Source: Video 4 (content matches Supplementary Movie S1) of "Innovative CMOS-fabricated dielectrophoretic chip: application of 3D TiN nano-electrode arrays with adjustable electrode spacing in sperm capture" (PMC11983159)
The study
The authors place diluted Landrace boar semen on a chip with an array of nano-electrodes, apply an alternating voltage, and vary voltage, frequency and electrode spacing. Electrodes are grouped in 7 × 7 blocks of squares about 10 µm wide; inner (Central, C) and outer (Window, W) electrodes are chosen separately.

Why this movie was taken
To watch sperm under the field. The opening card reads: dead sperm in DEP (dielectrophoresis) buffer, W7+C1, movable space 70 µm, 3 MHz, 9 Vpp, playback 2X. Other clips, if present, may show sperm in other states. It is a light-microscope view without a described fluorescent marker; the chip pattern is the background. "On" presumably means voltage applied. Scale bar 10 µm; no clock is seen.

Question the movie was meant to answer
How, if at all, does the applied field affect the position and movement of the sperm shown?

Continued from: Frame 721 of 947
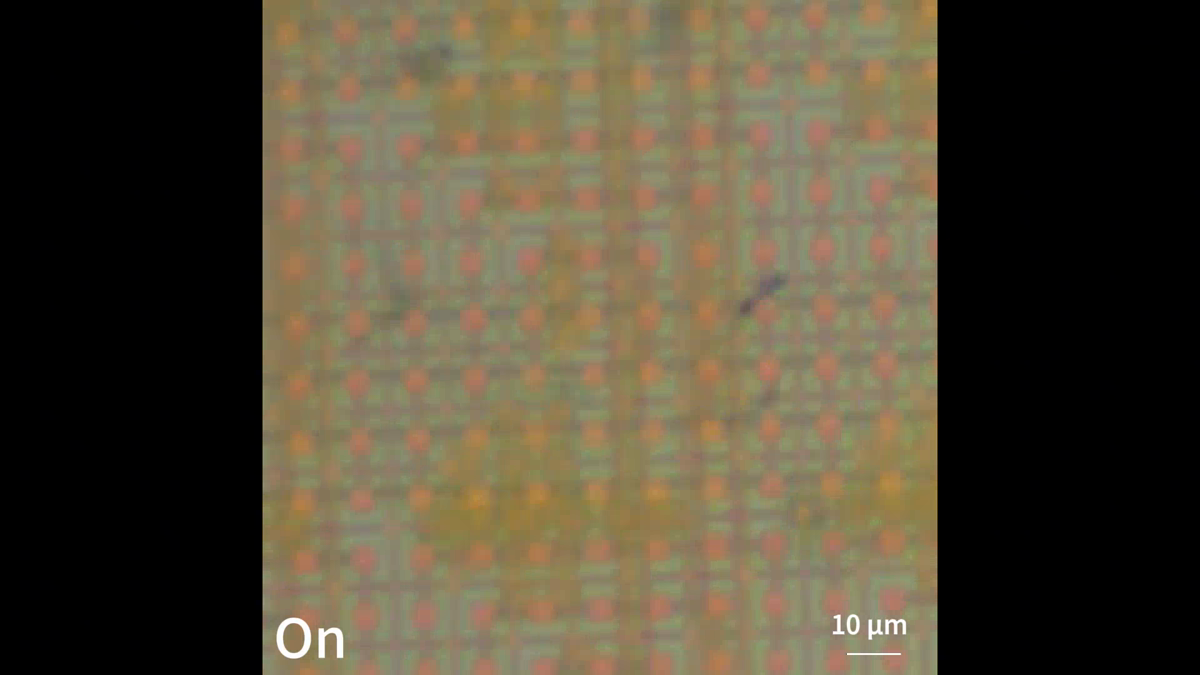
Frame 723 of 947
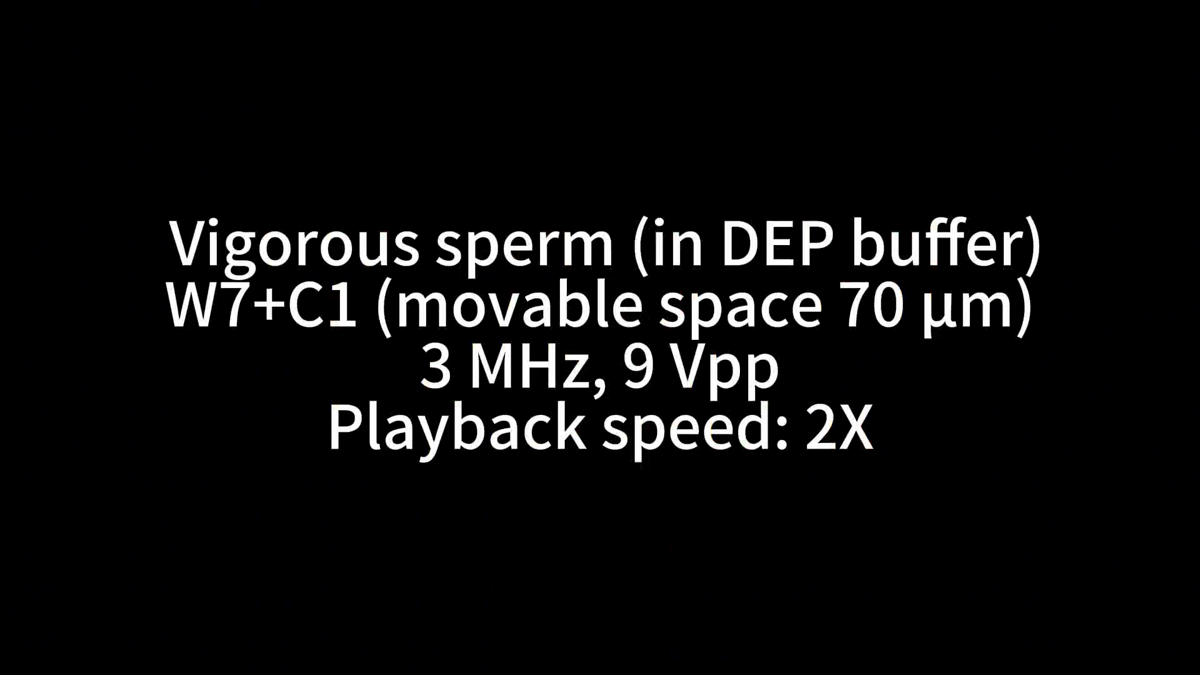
The motile-sperm test ends with the voltage still on, so these cells, like the dead one, are never seen released, and confinement cannot be told from a tethered tail by that route. The new card introduces "vigorous" sperm in the same buffer, with the same electrodes, 3 MHz, 9 Vpp and 2X playback; no cell is in view yet.

The card does not define vigorous, but it probably means faster or more forward swimming, with more ATP-driven dynein work per second or a beat that makes better headway. If membranes are similarly intact, the electrical pull on such a cell should resemble that on the motile one, so the comparison mainly tests thrust against the field. In one study, stored boar sperm averaged about 38 µm/s along their path and 20 µm/s in a straight line (PMC7736033), so a free cell would need roughly two to four seconds to cross 70 µm. Turning back repeatedly at the same electrode boundary would favour a field barrier; straight crossing would mean thrust wins.

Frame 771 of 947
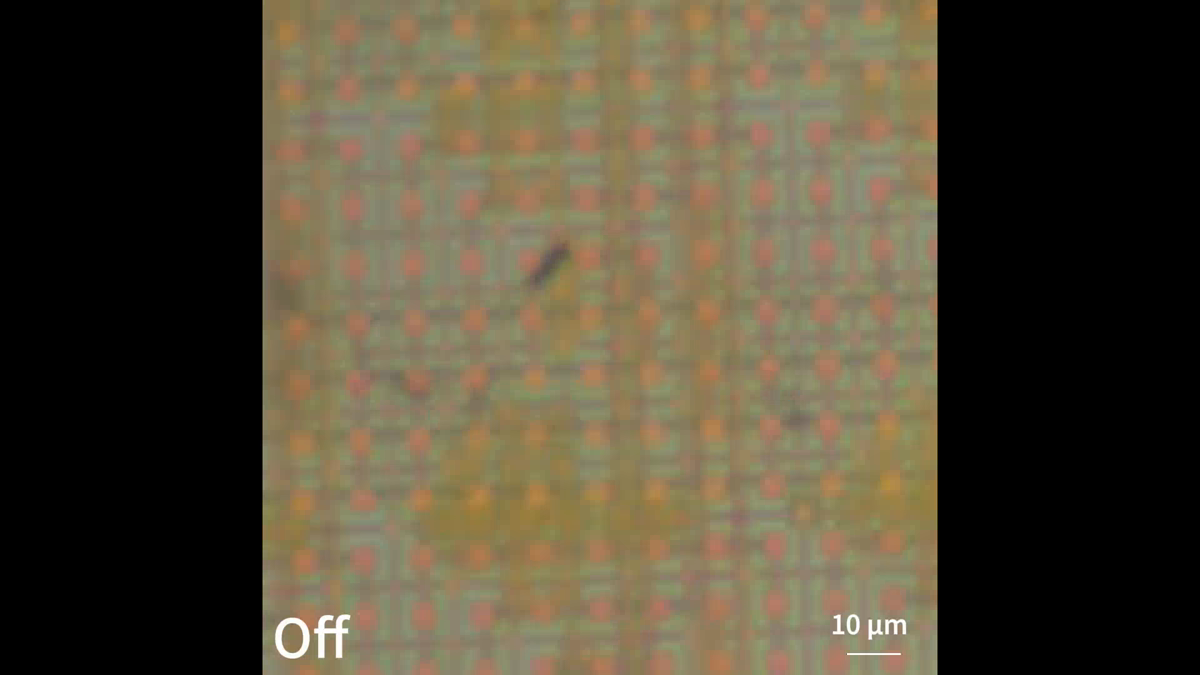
The vigorous test starts from the very same view as the motile test: the sharp, slanted rod and all the fainter bodies lie exactly where they did when that clip began. This is the same footage shown again, so the vigorous sperm is another individual in one field, under the same voltage and at the same time as the motile one. The comparison is therefore well matched for buffer, flow and field, but it rests on one chosen cell of each kind.

With the voltage off, the cells should be limited only by their own thrust, the liquid and the chip surface, but a single view shows position, not vigour. The rod, about 11 µm long and 3 µm wide, is consistent with a head seen nearly edge-on plus part of the midpiece. Extra vigour must show in the path: sustained advance along the head axis, compared with turning in place. If such advance slows or turns back at the same electrodes while the voltage is on, the field becomes a better explanation than drift.

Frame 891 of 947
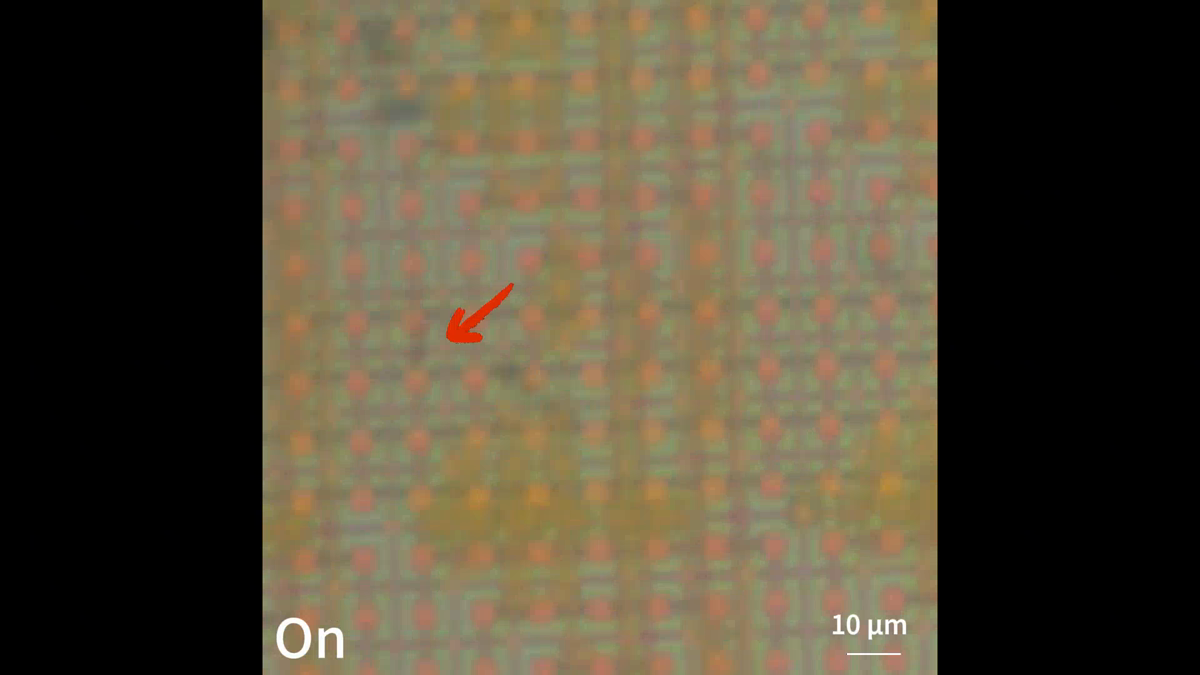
Under the same field in which its neighbour turns in place, the vigorous sperm swims steadily forward, with no sign of capture. It can first be followed from about frame 861, well after the label changes to "On" at frame 801, when it comes out from beside the body marked as dead in the first clip. In the next 30 frames it advances about 26 µm along its own head axis, passing electrodes on the way, and the authors' arrow marks it from frame 875. Its head flashes between sharp rod and faint streak, as expected of a rolling head driven by a beating flagellum. Its path before switch-on is not seen, so whether the field slows it is unknown.

The other body that turns from compact to slanted while barely shifting is the motile sperm of the previous clip, replayed. Its lingering here is the same evidence shown twice. Three cells, one nearly still, one turning and one advancing, therefore meet the same voltage together, so their own condition, height or contact with the chip must make the difference.

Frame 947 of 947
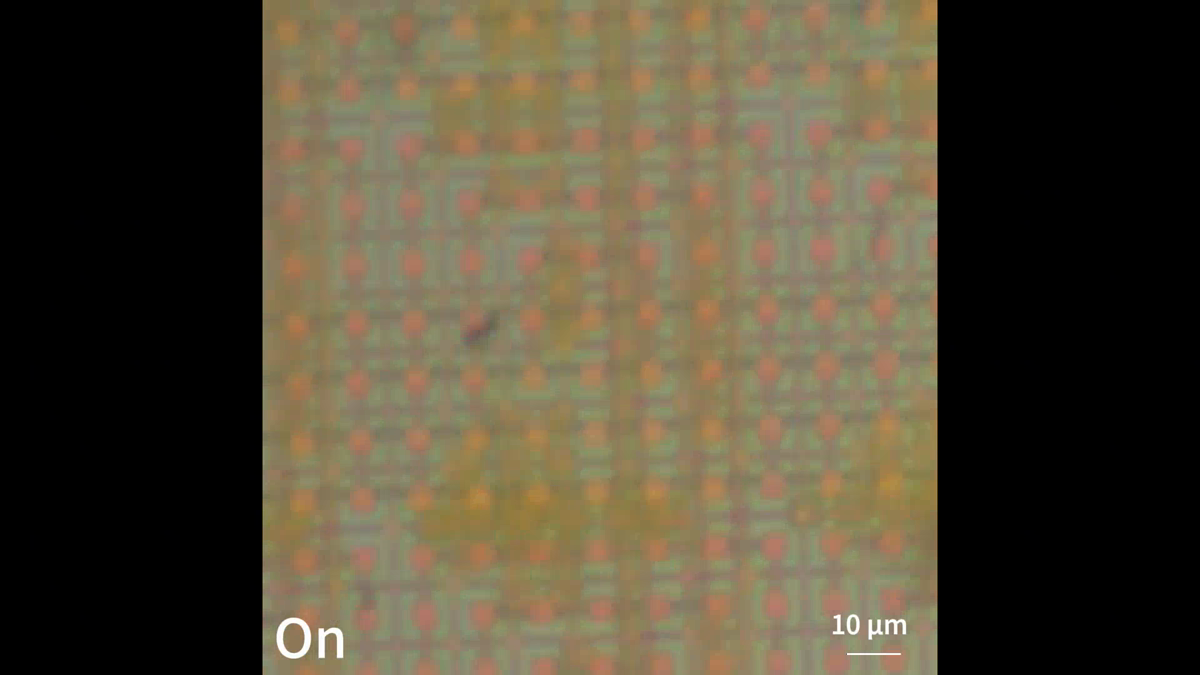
The vigorous sperm crosses the electrode array despite the voltage, with no sign of capture or turning back. It covers about 49 µm in a continuing diagonal path up to frame 929, when the arrow disappears, and about 75 µm since it could first be followed. The head itself can be seen along this path, repeatedly as a sharp rod pointing the way it travels, and not only through the arrow. Its pace is uneven, with about 29 µm covered in one stretch of 16 frames. A distance of roughly the whole 70 µm movable space shows flagellar thrust exceeding the local electrical pull and drag, although the block edges are not marked, so a barrier at the boundary is not tested.

On its way it passes within about 15 µm of the motile sperm, which goes on turning in its small area, while the dead cell near the upper edge hardly shifts. Flow cannot move these neighbours so differently, so their own propulsion must matter most, with height or sticking adding to it. The voltage stays on to the end; the movie therefore supports differences in motility, but does not establish field-induced retention.

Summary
Sperm on this chip move by flagellar thrust if alive and only passively if dead; the alternating field adds a pull or push that depends on how cell and buffer polarise. The three clips come from one recording: the motile and vigorous clips show the same view twice, and the dead clip shows a neighbouring, overlapping crop. The cards therefore label three individuals under one voltage. Swimmers cross in all directions before and after switch-on (frames 79, 489, 801). The "dead" cell settled after switch-on, stayed put, then crept about 12 µm and turned slowly (frames 289–407). The motile cell kept swinging its head axis in a drifting area of roughly 22 by 33 µm (frames 501–721). The vigorous cell advanced about 75 µm across the electrodes (frames 861–929). Over 30 frames their typical displacements were about 4, 9 and 33 µm. The voltage stayed on to each clip's end, so release was never seen.

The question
The movie answers this only partly. At 3 MHz and 9 Vpp the field does not stop, align or turn back the sperm that swim well. Differences in movement follow the state of the cell, since all three share field and liquid. Whether the field changes any one cell's movement is not shown. The motile cell probably lingered before switch-on (frames 461–475) and did not halt when voltage came on. The dead cell settled only afterwards (by frame 147), which fits weak attraction but also settling or sticking. The vigorous cell has no track before switch-on. A 70 µm barrier is neither shown nor excluded, because block edges are unmarked.

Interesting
1. The motile head swings its axis about every 12–14 frames and flashes between rod and blur, while the dead head changes slowly. This probably reports flagellar beating, by rolling or circling. Sure of the contrast, moderately sure of the cause; high-speed imaging at several focal depths would separate rolling from circling.

2. A faint, slow body, probably present before switch-on, seems to reach the dead cell's final site (frames 97–147) and remain. Field attraction may hold cells too weak to swim away. Low confidence, since swimmers cross it and this is one cell; repeated off–on–off cycles with membrane staining would tell.

3. The motile cell beats but gains little ground while the vigorous one passes within about 15 µm (frame 907). A tail stuck to the chip, a circling beat or a weak hold on one part of the cell could explain it. Fairly sure of the difference, unsure of the cause; tail-resolved tracking through switch-off would test it.

